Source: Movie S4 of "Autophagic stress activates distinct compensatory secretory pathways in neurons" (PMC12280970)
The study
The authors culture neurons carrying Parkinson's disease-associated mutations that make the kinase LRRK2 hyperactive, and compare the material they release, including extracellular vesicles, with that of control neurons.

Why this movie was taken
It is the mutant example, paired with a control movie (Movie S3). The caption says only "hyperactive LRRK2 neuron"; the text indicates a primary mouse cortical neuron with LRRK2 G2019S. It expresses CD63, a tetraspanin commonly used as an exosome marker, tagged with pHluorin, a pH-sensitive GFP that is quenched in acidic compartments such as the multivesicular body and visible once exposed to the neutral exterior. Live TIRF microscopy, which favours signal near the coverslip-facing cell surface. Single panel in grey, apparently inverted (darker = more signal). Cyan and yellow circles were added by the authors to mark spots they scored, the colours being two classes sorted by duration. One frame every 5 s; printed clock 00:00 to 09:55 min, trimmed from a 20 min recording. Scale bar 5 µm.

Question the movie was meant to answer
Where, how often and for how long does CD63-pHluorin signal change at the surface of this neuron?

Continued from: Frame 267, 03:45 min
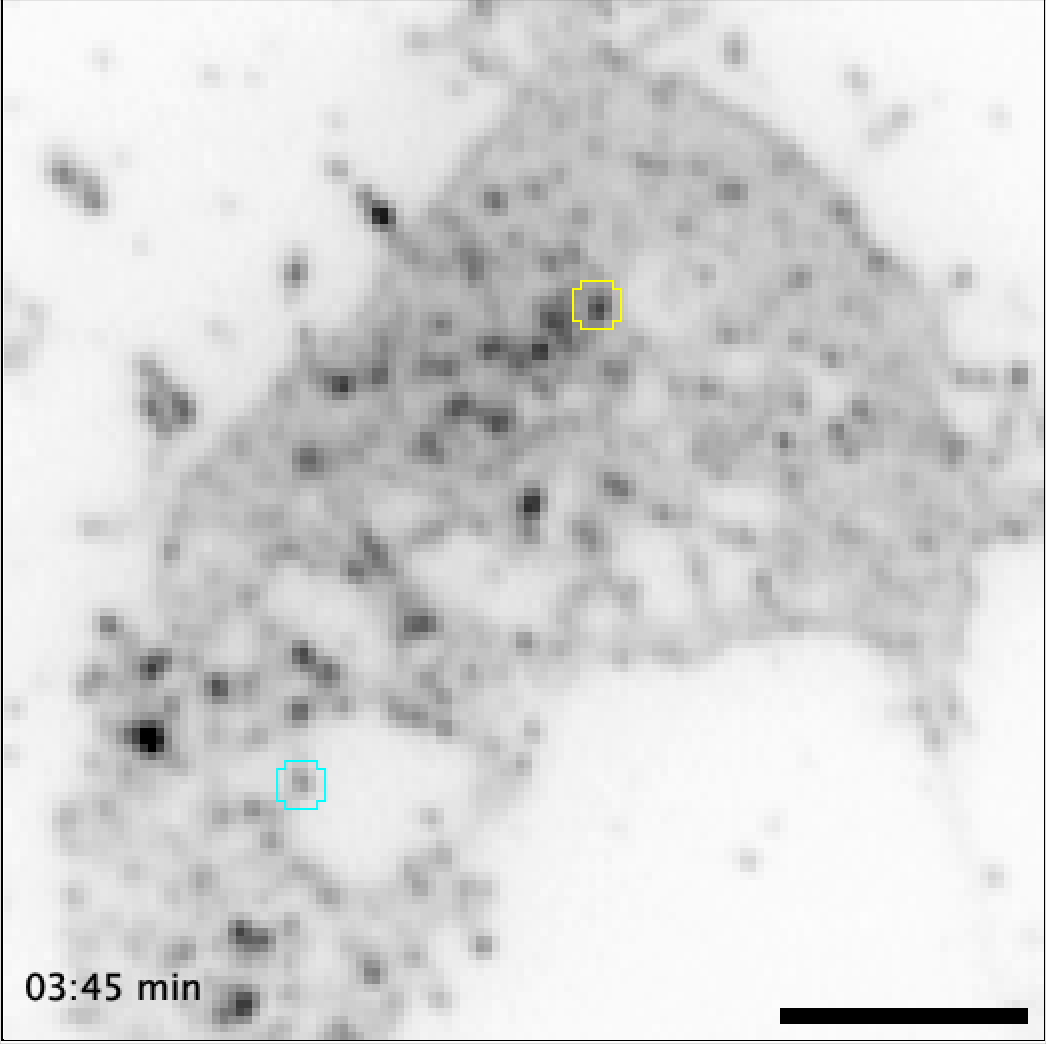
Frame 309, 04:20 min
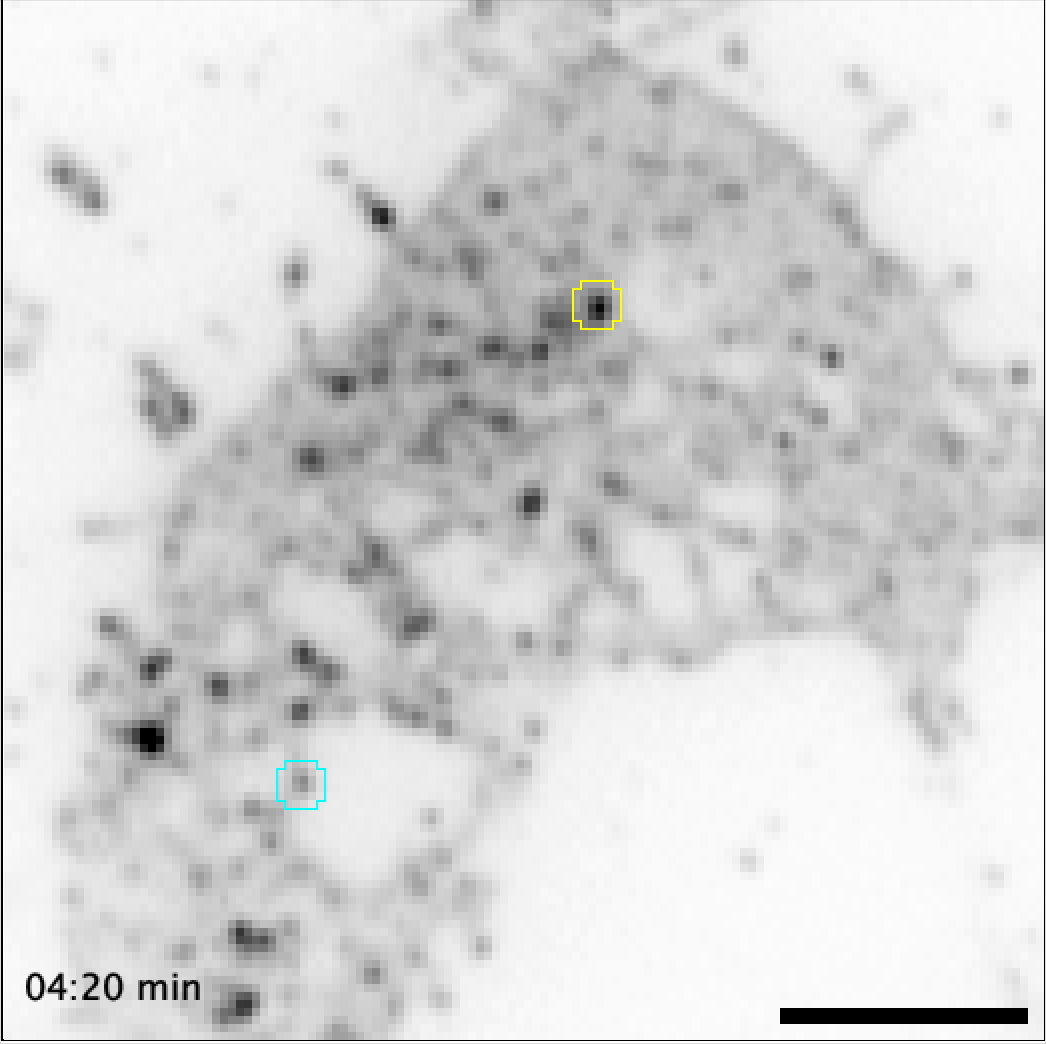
The scored event beside the upper-left CD63 cluster is sustained: its punctum stays compact for at least 40 s after onset, then strengthens further between 04:15 and 04:20. Because adjacent older puncta do not brighten with it, a focus shift is unlikely. An MVB whose fusion pore stays open, or whose vesicles remain attached, would explain the persistence. The late rise could be a second compartment fusing at the same place, further neutralisation, or simply closer approach to the coverslip; a single fusion followed by steady dispersal does not predict it. The scored spot at the lower-lobe gap also persists, weak and steady, for at least 60 s.

The briefest strong CD63 flash so far is unmarked and lies just outside the upper tip of the footprint: faint at 03:45, intense at 03:50, weaker at 03:55 and gone by 04:00. A vesicle or fragment drifting past the coverslip, or a fine process touching down, is as likely as fusion there.

Within the upper-left cluster, an older punctum gives way after 04:00 to a curved band, again suggesting changing contact. On the right, weak puncta come and go within 5 to 15 s along the rim of the pale gap, and a stronger unmarked one appears by 04:20; fusion, endosome movement and changing adhesion remain possible.

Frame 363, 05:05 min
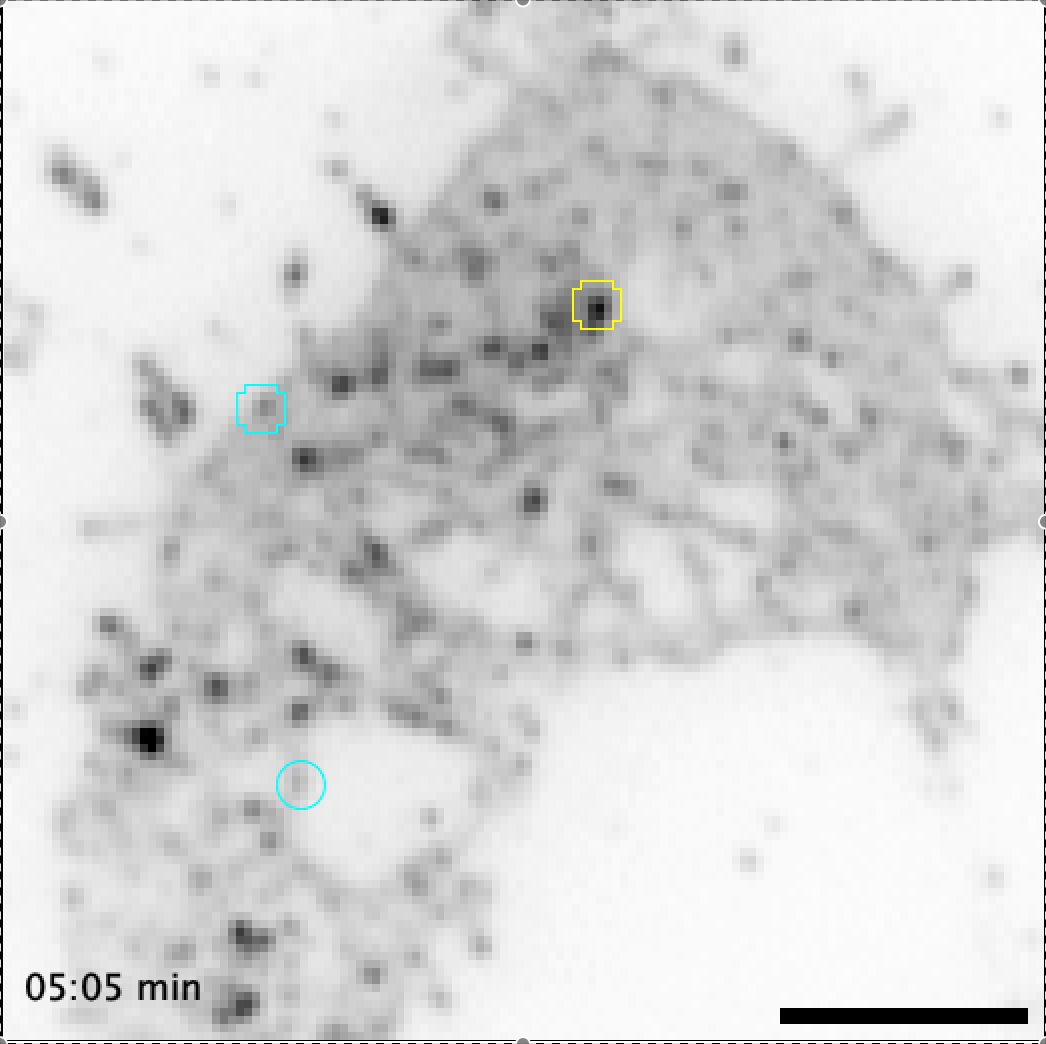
The scored compartment beside the upper-left CD63 cluster stays visible for at least 85 s after onset, but its signal fluctuates: strong at 04:35, weaker at 04:40, strong again by 04:55. Small movements within the TIRF field or changing luminal pH would explain reversible swings better than repeated fusions; older puncta do not swing with it, arguing against a focus shift.

The lower-lobe event ends in one step. Its CD63 stays level from 03:20 to 05:00, then drops to its starting value by 05:05, after about 105 s. A flat plateau ended within 5 s is not slow dispersal; pore closure with fast reacidification, or detachment and departure, would fit better. Since the brief first event shares its class, the other class is probably longer still.

A third event of this class switches on at the neuron's upper-left margin between 04:50 and 04:55, as a small but distinct punctum still present at 05:05. An older punctum about 1.4 µm away brightens at the same time, so a local change in membrane contact could contribute.

An unmarked punctum at the central-left gap fades gradually from about 04:40, consistent with CD63 dispersal or membrane lifting, while the right-hand one seen at 04:20 weakens within about 15 s.

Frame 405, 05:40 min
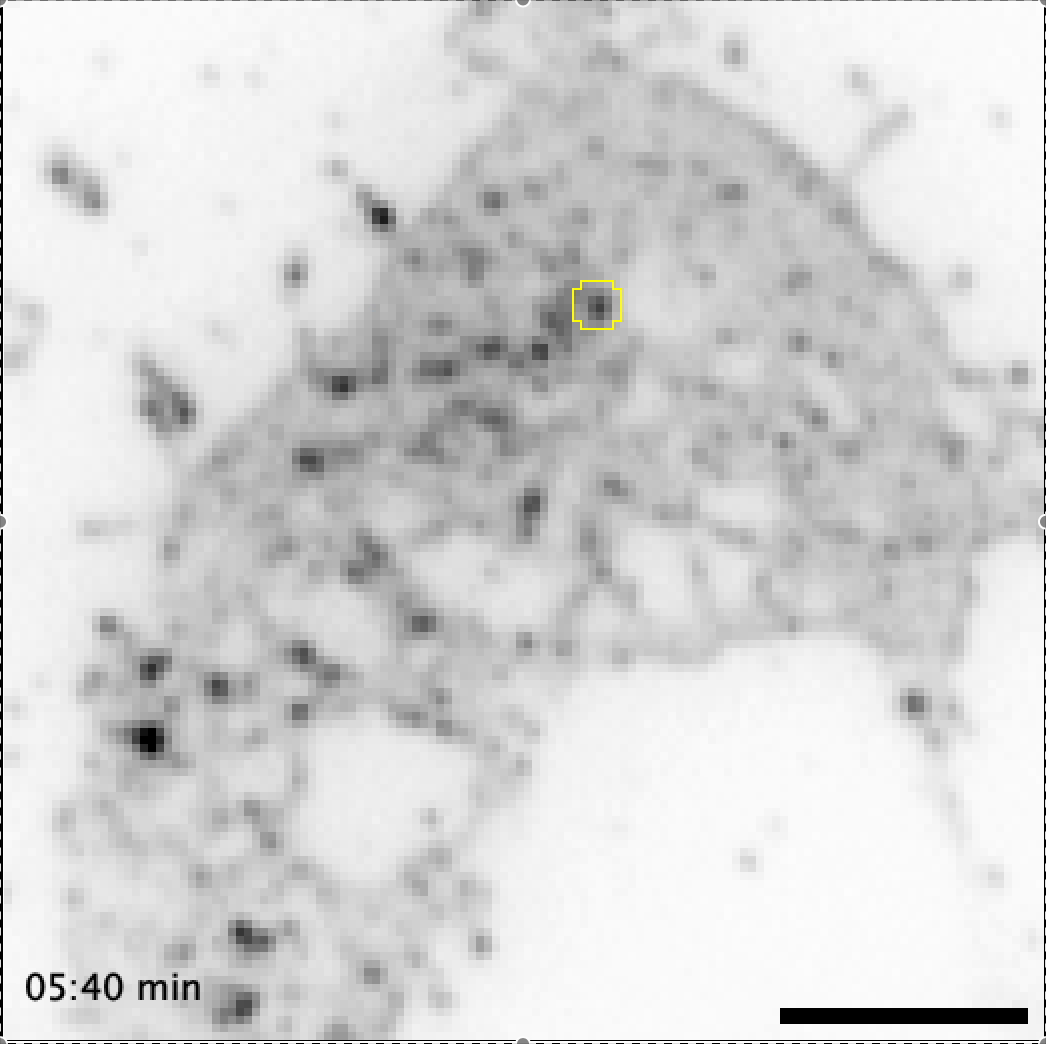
The third scored event of the shorter class ends in this interval. Its CD63 punctum at the upper-left margin strengthens to about 05:20, dips at 05:25, is back at full strength at 05:30 and is almost gone at 05:35, about 40 s after onset. Loss within 5 s after a full recovery does not look like slow dispersal; a compartment leaving the TIRF field, or closing and reacidifying quickly, fits better. A pore that flickered shut at 05:25, or a brief shift in depth, could explain the dip.

The longer-class compartment beside the upper-left cluster persists to at least 2 min. It weakens from 05:15, recovers at 05:30 and falls again by 05:40, so it is still swinging rather than decaying steadily.

At the base of the lower-right process, a compact CD63 spot returns a third time, rising from about 05:30, as a faint thread becomes visible along the process. Repeated fusion remains possible, but the process settling onto the coverslip could contribute. The punctum above the central gap elongates again from 05:15, probably as a neighbouring compartment joins it or it moves; another strengthens gradually beside the central-left gap, unlike an abrupt pore opening.

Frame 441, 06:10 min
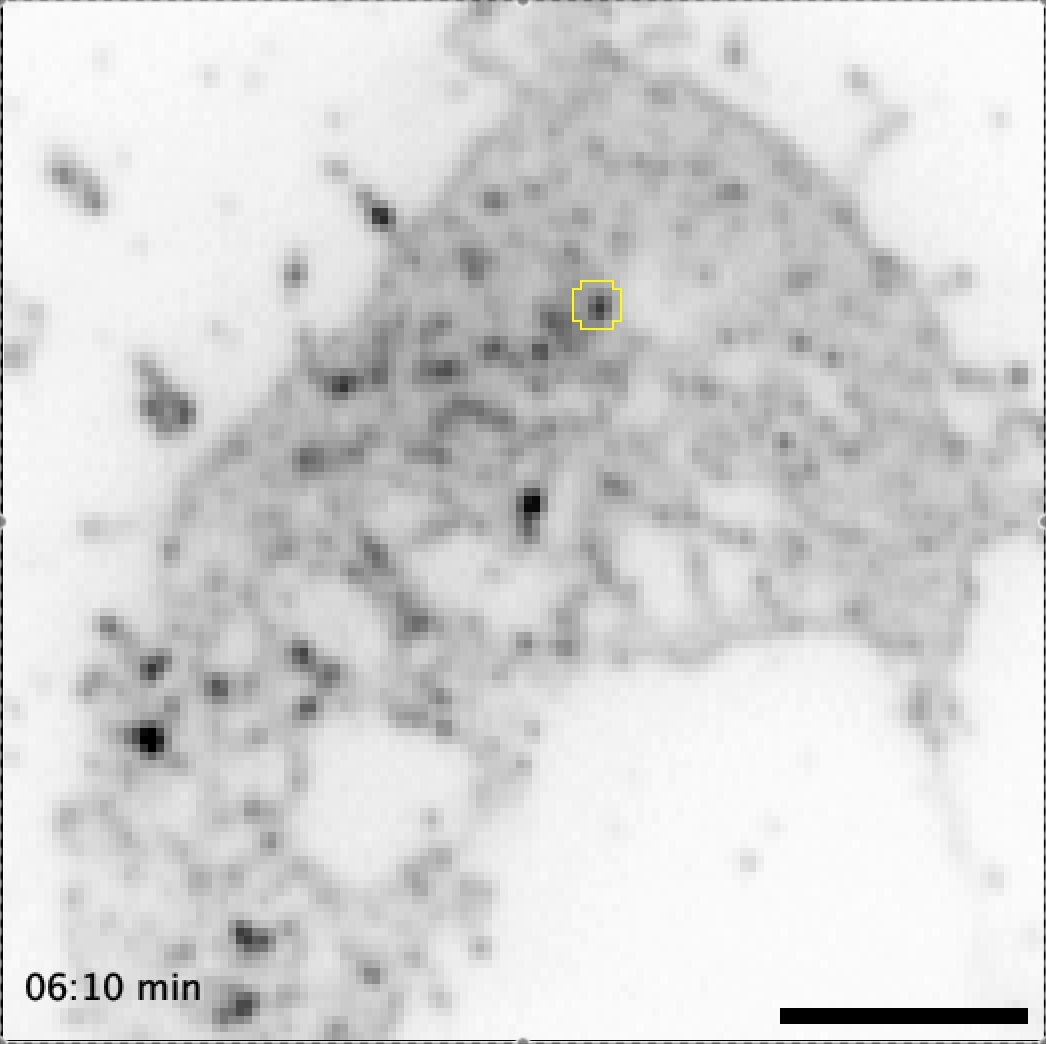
The neuron opens no newly scored compartment in this interval. The longer-class one beside the upper-left CD63 cluster stays visible to at least 150 s: weaker around 05:50 to 05:55, strong again by 06:00. An MVB left open or vesicles held at the surface could give this persistence, with small movements in the TIRF field or pH shifts adding the swings.

The elongated punctum above the central gap swings more strongly, darkening at 05:55, falling at 06:00 and reaching its darkest at 06:10, mainly at its upper end. The last rise could be added CD63 from a fusing MVB, but the earlier reversal makes motion in the TIRF field at least as likely.

An older punctum at the left of the upper-left cluster wavers, then is pale and diffuse by 06:10, so even this long-lived pool turns over. The lower-right process spot persists to 06:05, then drops within 5 s. Its third episode, about 35 s long, again ends abruptly, favouring reacidification or departure over slow dispersal.

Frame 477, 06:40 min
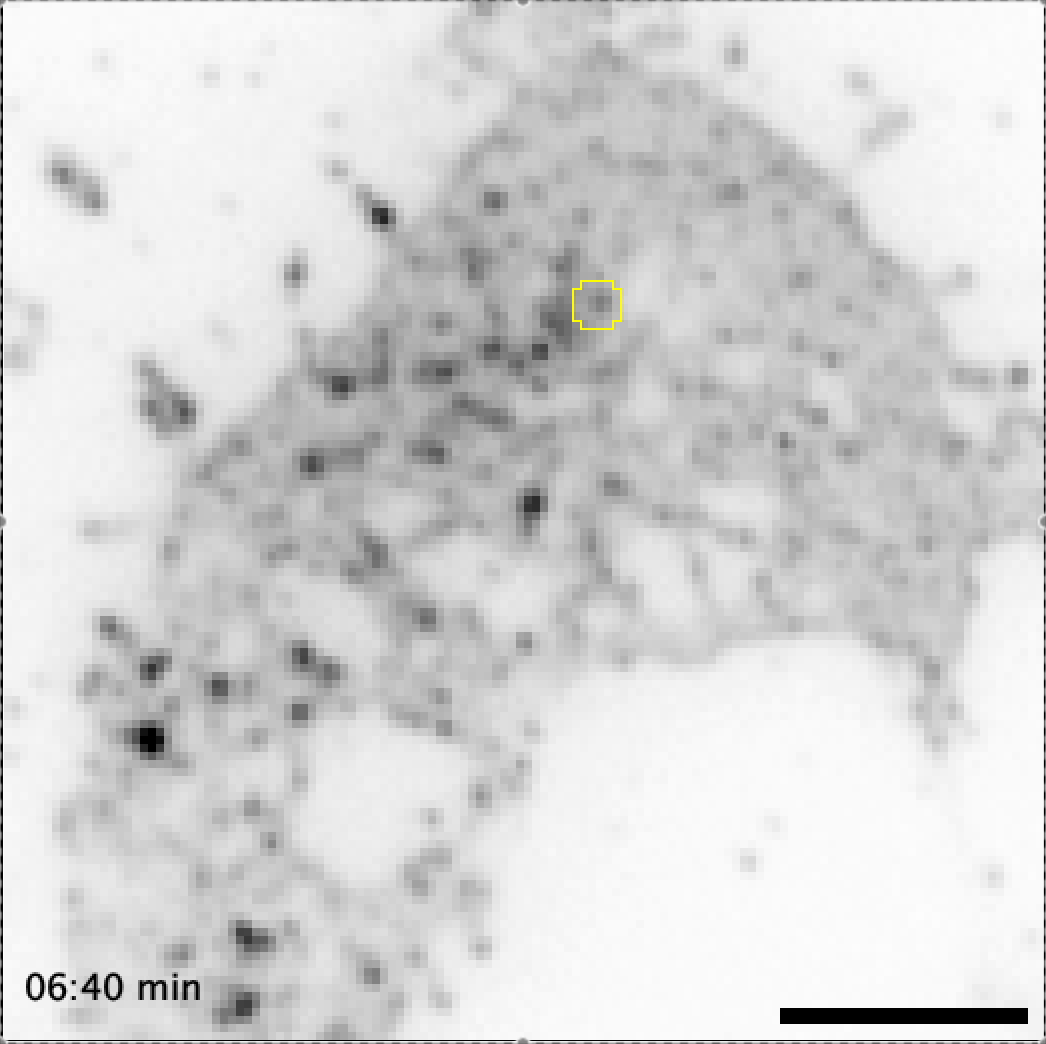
The longer-class compartment beside the upper-left CD63 cluster is now losing its surface signal, about 3 min after onset. It stays strong to 06:20, drops at 06:25, rebounds at 06:30, then is weak at 06:35 and faint by 06:40. The rebound rules out a simple one-way loss of CD63 into the membrane; a compartment moving within the TIRF field, or a pore closing and reopening with luminal pH swings, fits better. The circle remains, and an earlier dip reversed, so the event may not be over. No halo accompanies the loss, and neighbouring older puncta hold, arguing against a focus shift.

The punctum above the central gap falls after 06:10 and partly recovers by 06:35, so its last rise was not a lasting addition of CD63. The older punctum left of the cluster is compact again, so its earlier paling was reversible, not clear turnover.

On the right side, an unmarked punctum beside a pale gap is strong at 06:30 and 06:35 and weakens by 06:40: brief fusion, endosome movement or local adhesion could all produce it.

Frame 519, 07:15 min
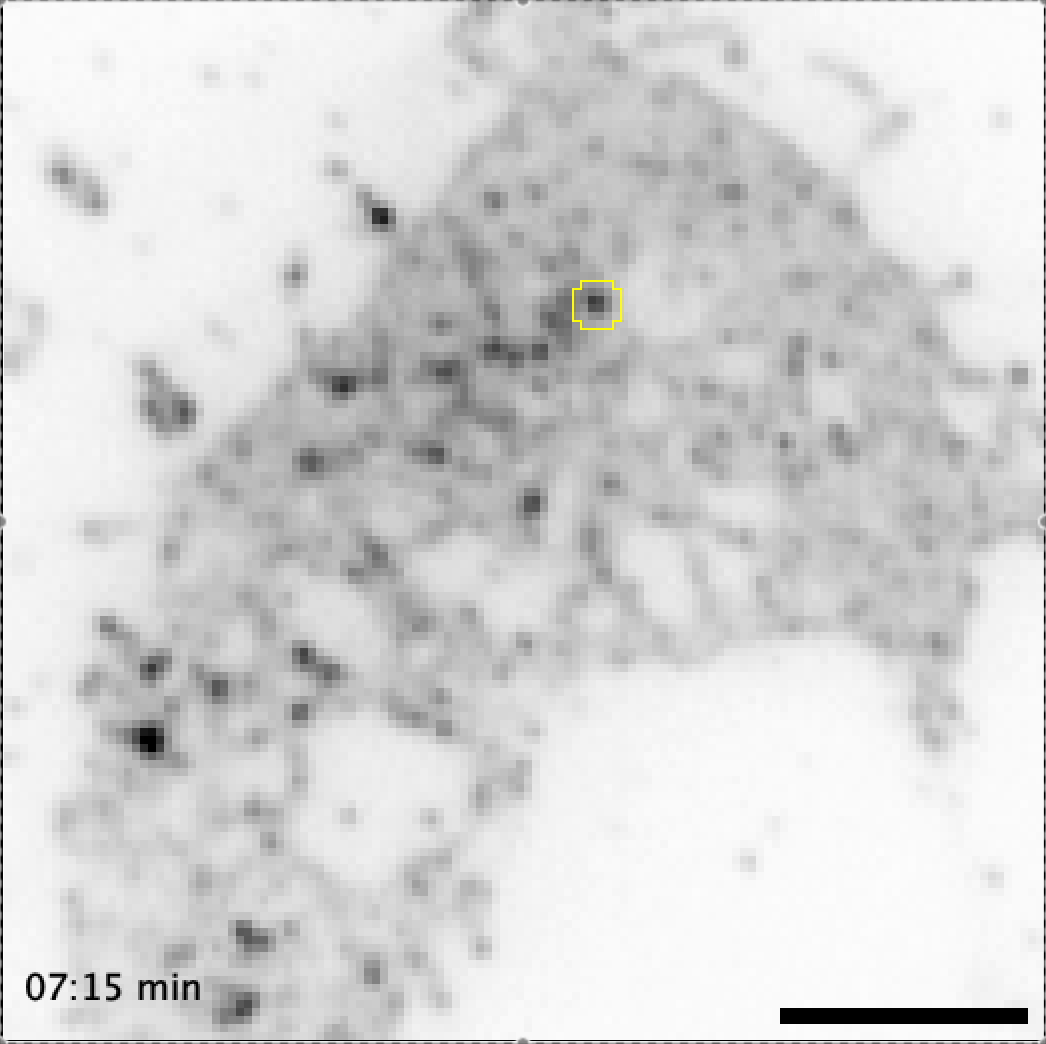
The longer-class compartment beside the upper-left cluster has not ended: its signal partly recovers by 06:45, weakens again by 07:00, then is compact and strong at 07:10 and 07:15, over 3.5 min after onset. The fading noted at 06:40 was therefore another dip. Return to the same spot favours a tethered compartment that shifts in the TIRF field or cycles its luminal pH, perhaps through a flickering pore; a second MVB fusing there is possible but less economical. Nearby older puncta do not brighten comparably.

On the right, an unmarked CD63 punctum appears above a pale gap at 06:50, is strongest around 07:00, and is weaker and elongated by 07:15; another appears below the gap at 07:05. Both lie on the rim of a gap that shifts at the same time, so moving contact is at least as likely as two small fusions.

The punctum above the central gap keeps its lower extension to about 07:05; it then weakens by 07:10, beside a pale strip of membrane. Local lifting or movement of one of two adjoining compartments could explain that change.

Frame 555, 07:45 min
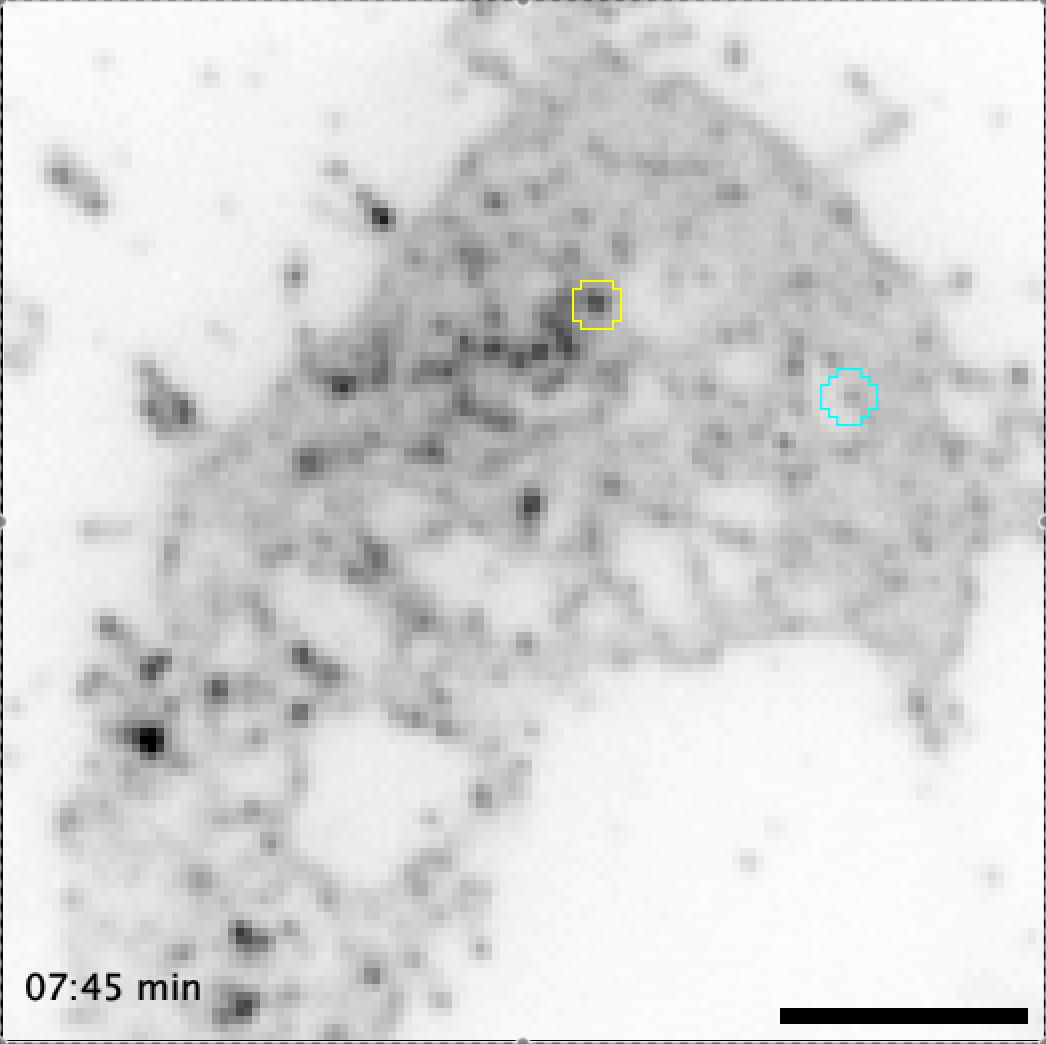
The authors score a fourth event of the shorter class on this neuron, circled from 07:25 in the right part of the footprint, but the CD63 evidence for MVB fusion is weak. The membrane there was a pale gap until 07:20; part of the gap closes by 07:25, leaving a faint punctum that wavers through 07:45. A small MVB could have opened, but the underside resettling onto the coverslip would bring existing CD63 into the TIRF field just as well. The punctum below the gap fades over about 10 s.

The first scored site, in the upper-left cluster, lights up again without being marked: CD63 returns there for a single frame at 07:25 and again at 07:45, within about 0.1 µm of the 01:25 spot and about as bright. Reappearance at one point suggests a tethered compartment that opens or approaches the surface repeatedly, rather than unrelated fusions. Its return also helps join the neighbouring puncta into a more continuous band.

The longer-class compartment beside the cluster stays fairly strong, without a deep dip, to about 4 min after onset, which supports a tethered, still neutral compartment.

